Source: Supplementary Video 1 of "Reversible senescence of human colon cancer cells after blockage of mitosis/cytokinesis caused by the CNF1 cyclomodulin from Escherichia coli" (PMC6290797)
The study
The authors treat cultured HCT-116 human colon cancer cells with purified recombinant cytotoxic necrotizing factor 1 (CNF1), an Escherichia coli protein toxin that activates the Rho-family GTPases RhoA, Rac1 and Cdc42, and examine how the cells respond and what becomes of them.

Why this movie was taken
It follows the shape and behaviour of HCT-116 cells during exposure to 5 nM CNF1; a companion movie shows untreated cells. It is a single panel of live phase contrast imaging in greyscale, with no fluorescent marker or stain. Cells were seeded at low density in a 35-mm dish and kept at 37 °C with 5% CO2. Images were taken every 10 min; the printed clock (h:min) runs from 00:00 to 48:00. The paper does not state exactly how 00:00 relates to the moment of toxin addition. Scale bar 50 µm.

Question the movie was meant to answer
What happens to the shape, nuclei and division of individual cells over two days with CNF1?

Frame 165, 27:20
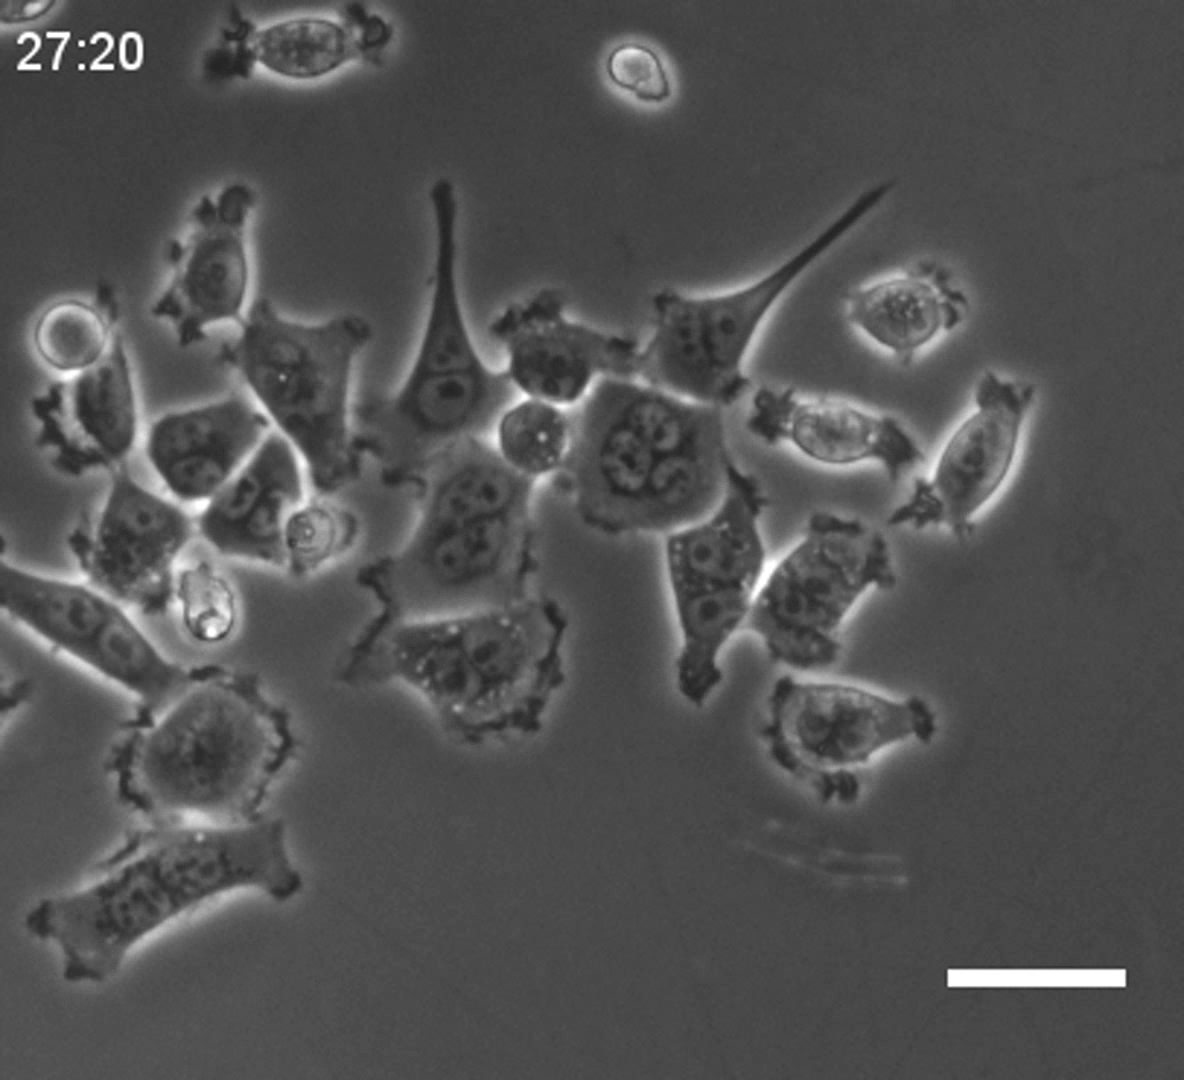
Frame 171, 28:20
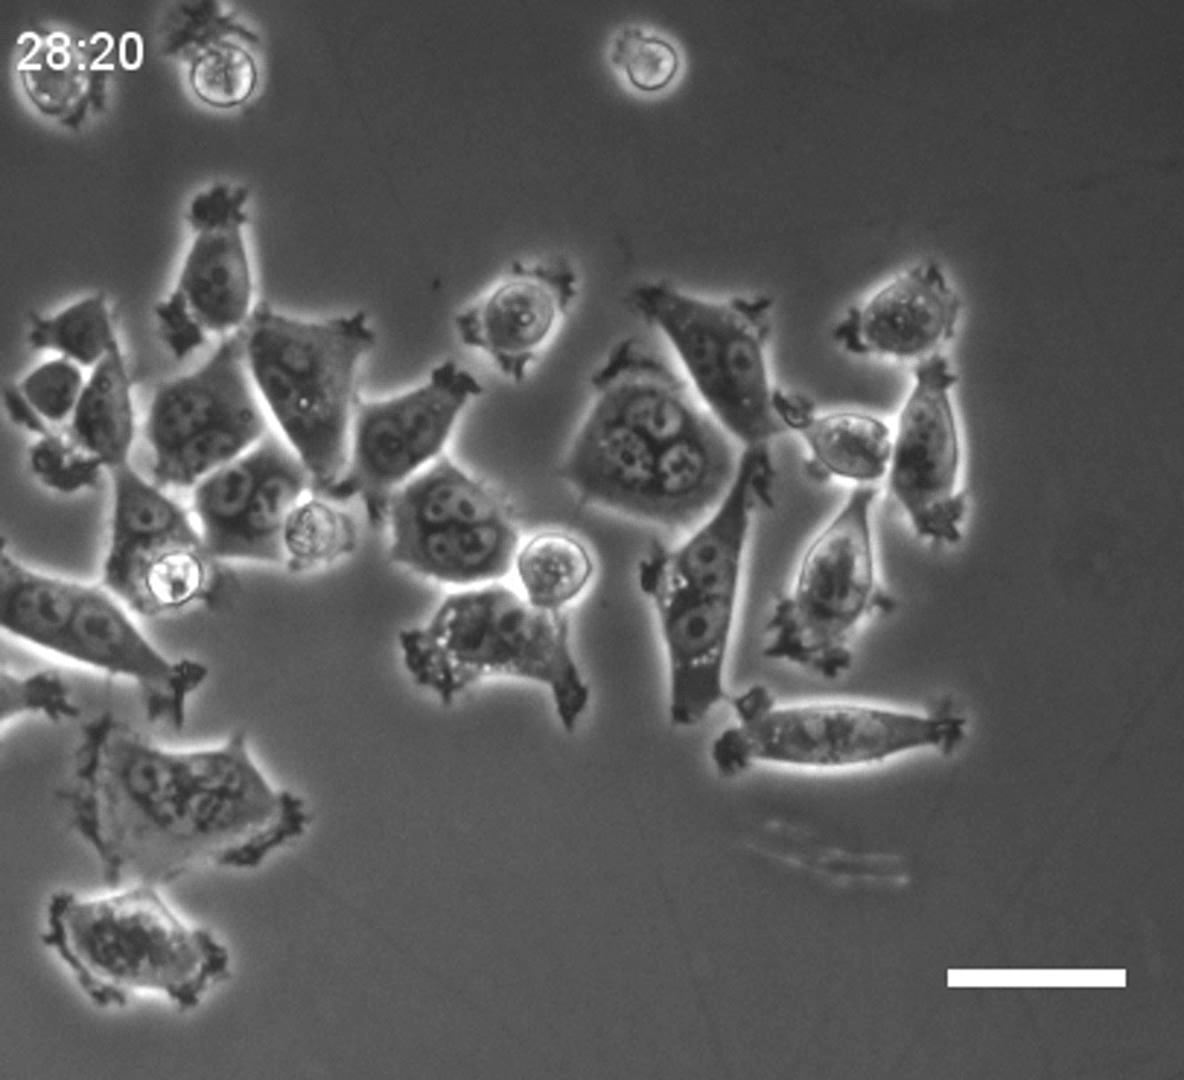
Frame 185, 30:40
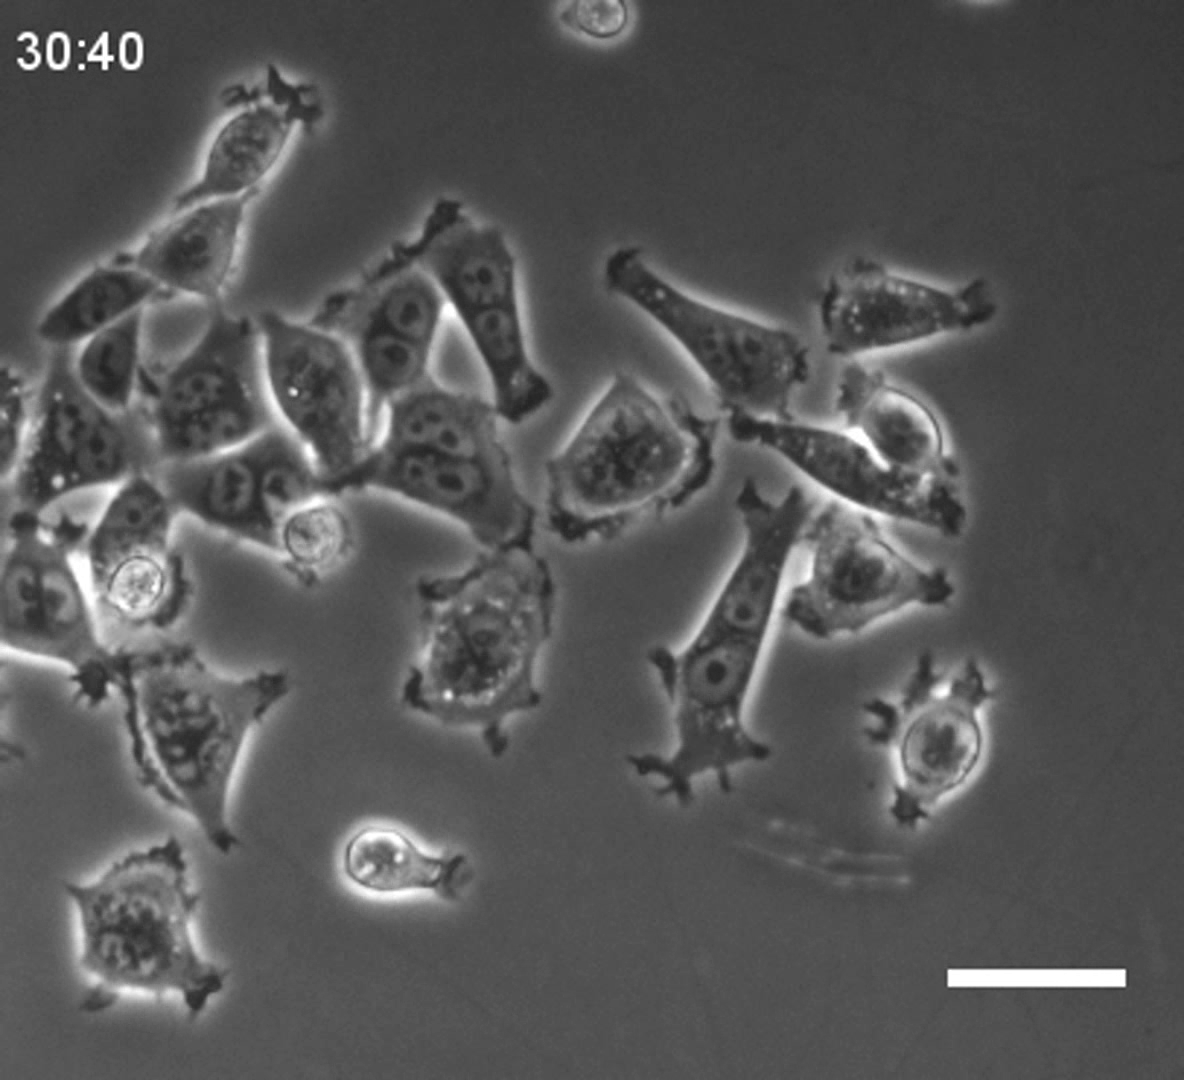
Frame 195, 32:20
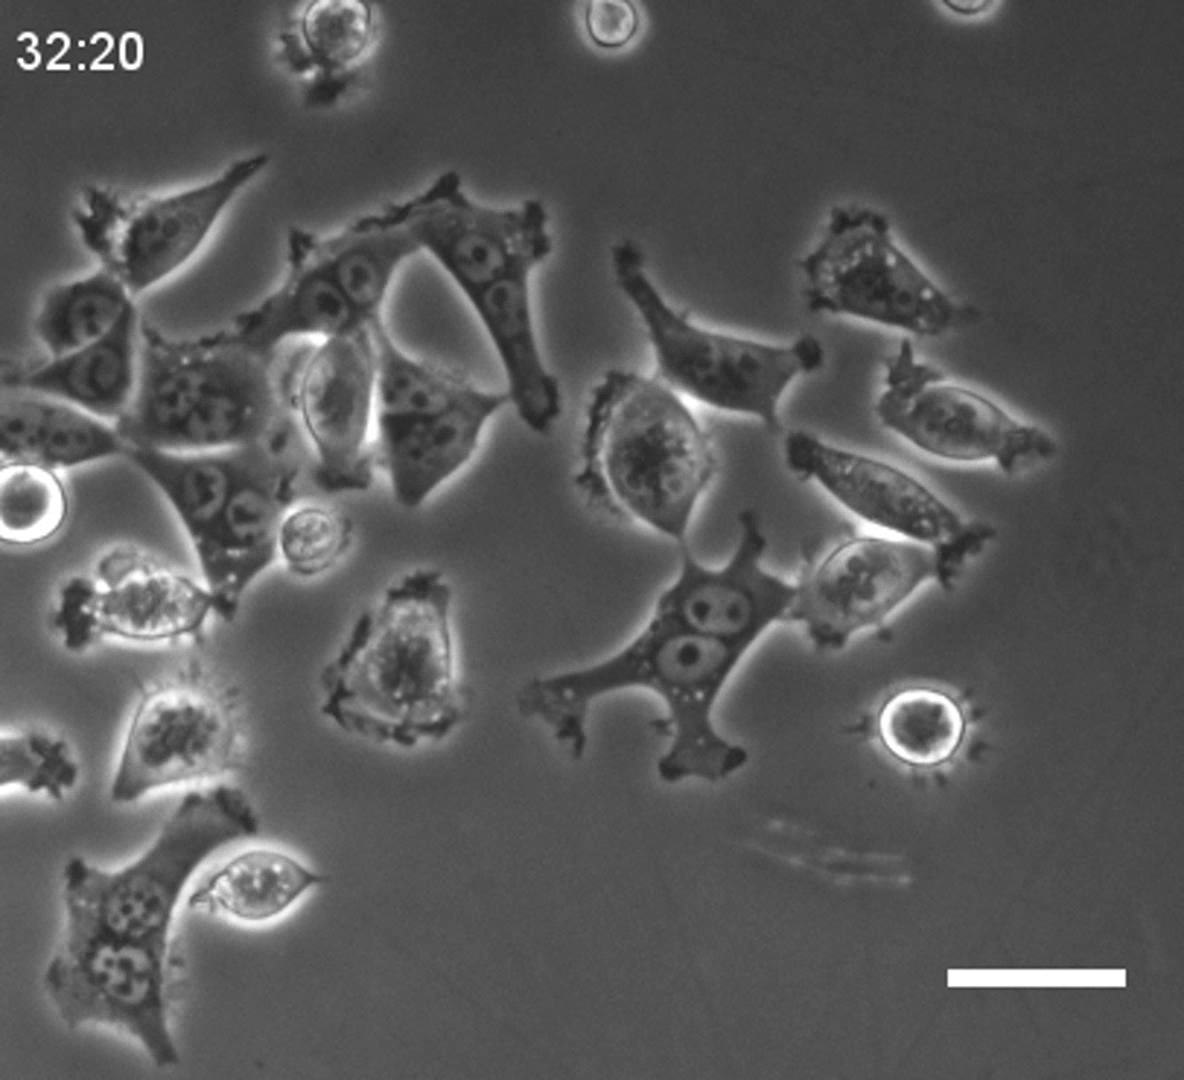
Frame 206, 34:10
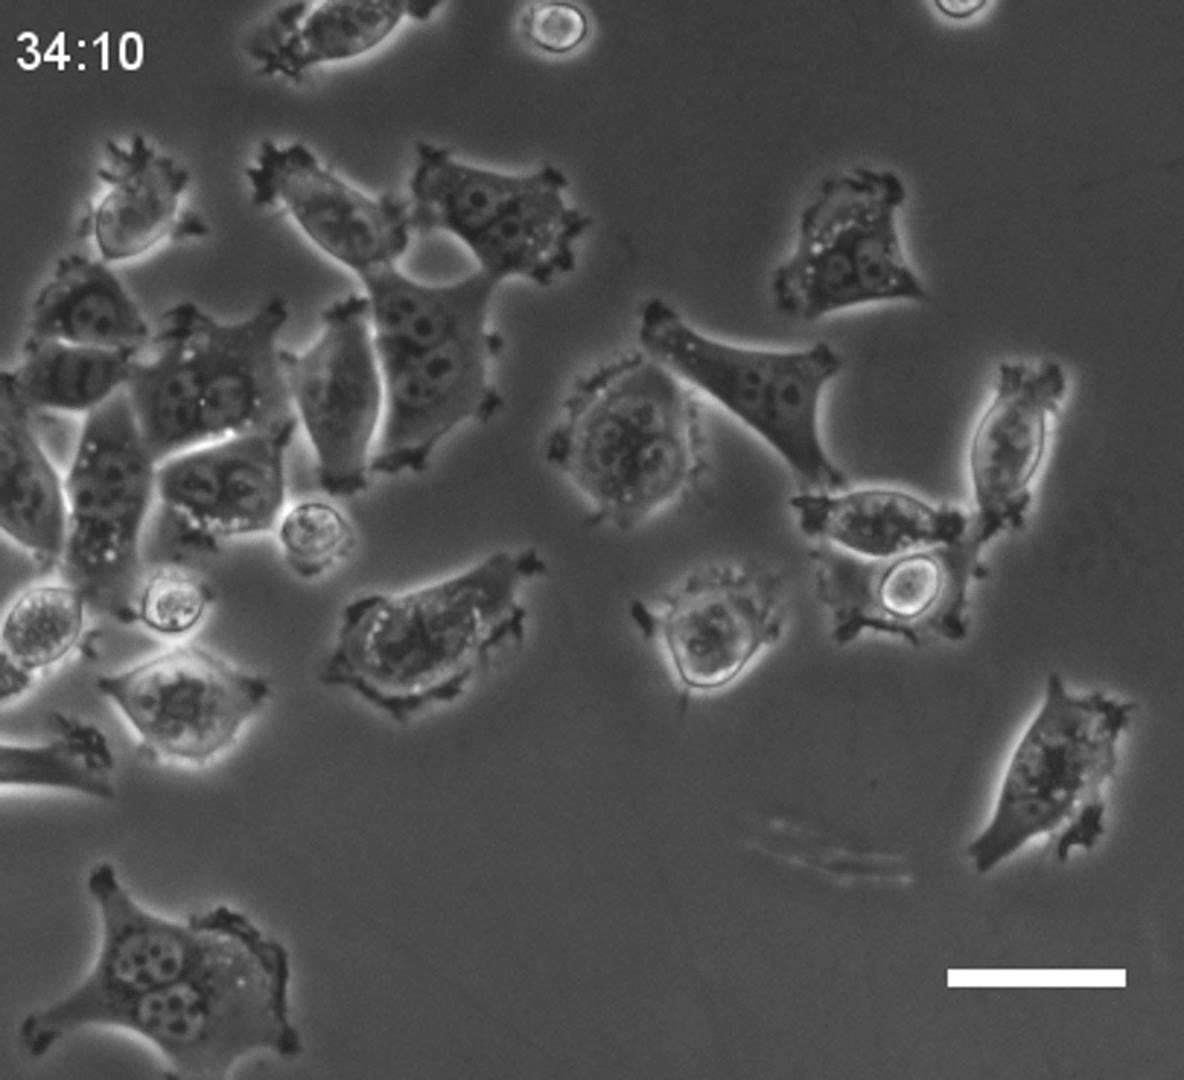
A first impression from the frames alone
After the second wave of failed mitoses, most multinucleate cells do not try again for about 20-25 h. Seen: the furrow-regressed cell (from 26:30), the central polygon (from about 26:40), the multinucleate lower cell (from about 27:10) and the lowest cell (from 22:30) contract and respread but show no further long, smooth rounded phase by 48:00 in my notes and the sampled frames. Inference: the cycle may stop or lengthen after higher ploidy or longer toxin exposure, even though the first failure was followed by re-entry in about one cycle. This would separate two questions, loss of cleavage and later cell-cycle exit. The wedged sphere at 36:20 is an exception.

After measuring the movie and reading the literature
Twice-failed cells go quiet, but film ends early
Four of four followed toxin-treated colon cancer cells that twice failed to divide did not round up a third time before the film ended, but only one of the four clearly waited longer than cells in the same film can take between attempts, and the paper already shows such cultures becoming senescent.

What could not be tested comes first. The film has no cycle marker, stops at 48:00, and has no untreated partner of equal length. I did not track every multinucleate cell, so the word 'most' in the finding is untested.

For the four named cells the description holds: 4 of 4 show no third rounding. Their first two failed mitoses were 18.5 h (lowest cell), 20.8 h (lower cell), 19.5 h (central polygon) and roughly 21-23 h (broad cell) apart. From the second onset they were then followed for at least 26.2, 22.0, 22.2 and 22.7 h. A ring detector that scores their real second mitoses at 1.7-1.9 stays below 0.8 on three of them; on the polygon it fires only on a granular bright cell lying on top in the last frames.

The same numbers weaken the inference. Only 1 of 4 cells waited clearly longer than intervals seen in this film. The cell listed as an exception is binucleate and most likely on its second attempt, about 23 h after its first (identity moderately certain), so a gap of 22-23 h is compatible with cycling. Several other cells still rounded between 31 and 40 h, and one, at frames 199-206, already had several nuclei; I did not trace its history, so it may be a third mitosis. In the other direction, no new smooth rounding began after 39:20, but cells in view were not counted and the field is small.

The fate of such cultures is settled better by the paper than by the movie. It reports p53, p21 and p16 rising, Rb losing phosphorylation, phospho-H3 falling at 48 and 72 h, 70% SA-beta-gal positive cells at 72 h and a stable >4C fraction after 48 h. Those are population data, not these cells. Once toxin is removed some polyploid cells divide again. In HCT116 made binucleate by an actin drug, over 80% enter the next mitosis and a second control point follows it (PMC8881269), so 'fail, cycle once, fail, stop' is expected.

Verdict: the observation is real for four cells; slowing or arrest is the likely cause but is not shown in them; the general conclusion is already in the source paper. Whether the second failure or the hours of toxin triggers exit is untested here. Longer filming with a cycle reporter, sorted by number of earlier failures, would decide it.

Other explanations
1. The recording ended before the next division: fits 3 of 4 cells; harder for the lowest cell and for the last 8.7 h without new roundings. About 25% as the whole story for the film.
2. Longer but continuing cycle (slow S phase or long G2): phase contrast cannot separate it from arrest; about 35% as contributor. The lowest cell's nuclei show no obvious growth from frame 206 to 289, by eye only.
3. Endocycling without rounding: the >4C fraction is stable from 48 to 72 h, but the Fig. 1b axis stops near 240 units, so a 16C peak would be out of view. About 10%.
4. Missed mitosis or identity swap: roundings in these cells last about 30-70 min against 10 min sampling. Under 5% for the two lower cells, somewhat higher in the crowded centre.
5. Phototoxicity or ageing medium: no untreated 48 h film (S2 ends at 24 h). About 15% as contributor.

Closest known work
PMC6290797 (source, opened): same cells and toxin; population senescence shown; no per-cell timing in the passages read.
PMC8881269 (opened, passages; nearest outside paper): HCT116 made binucleate with dihydrocytochalasin D; over 80% of tetraploids enter the next S phase and mitosis, and its introduction describes two control points, directly after cytokinesis failure and after the aberrant tetraploid mitosis. Same line and same logic of one more mitosis, then a block; it differs in a short, washed-out drug, no toxin and no second forced failure.
PMC5287111, PMC4562906, PMC554097 (abstracts only, not opened): PIDDosome-p53-p21 arrest after cytokinesis failure; failed mitosis before multinucleate senescence; doubts about a general tetraploidy checkpoint.
Left as new: only the timing of four cells, too few to add a result.

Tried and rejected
(a) Splice or repeated frames as cause of the gap: no repeats; one possible short pause at 131-132, before the long gap (a check gave no output and was rerun as 12). (b) Wedged sphere as a third mitosis: unlikely, binucleate and best traced to one earlier rounding. (c) Bright hits on the central polygon at 47 h: an overlying granular cell. (d) Rounding counts as mitotic index (1, 4, 9, 2, 3, 3, 3, 1 per 6 h): not used, small toxin-rounded cells inflate early bins and the last is the granular cell. (e) Nuclear growth: by eye only, not used. (f) S3 and S4 as replicates: different condition.
Not run: back-tracking of the late roundings (188-195, 189-193, 199-206, 237-244) and a full cell count; no calls left.

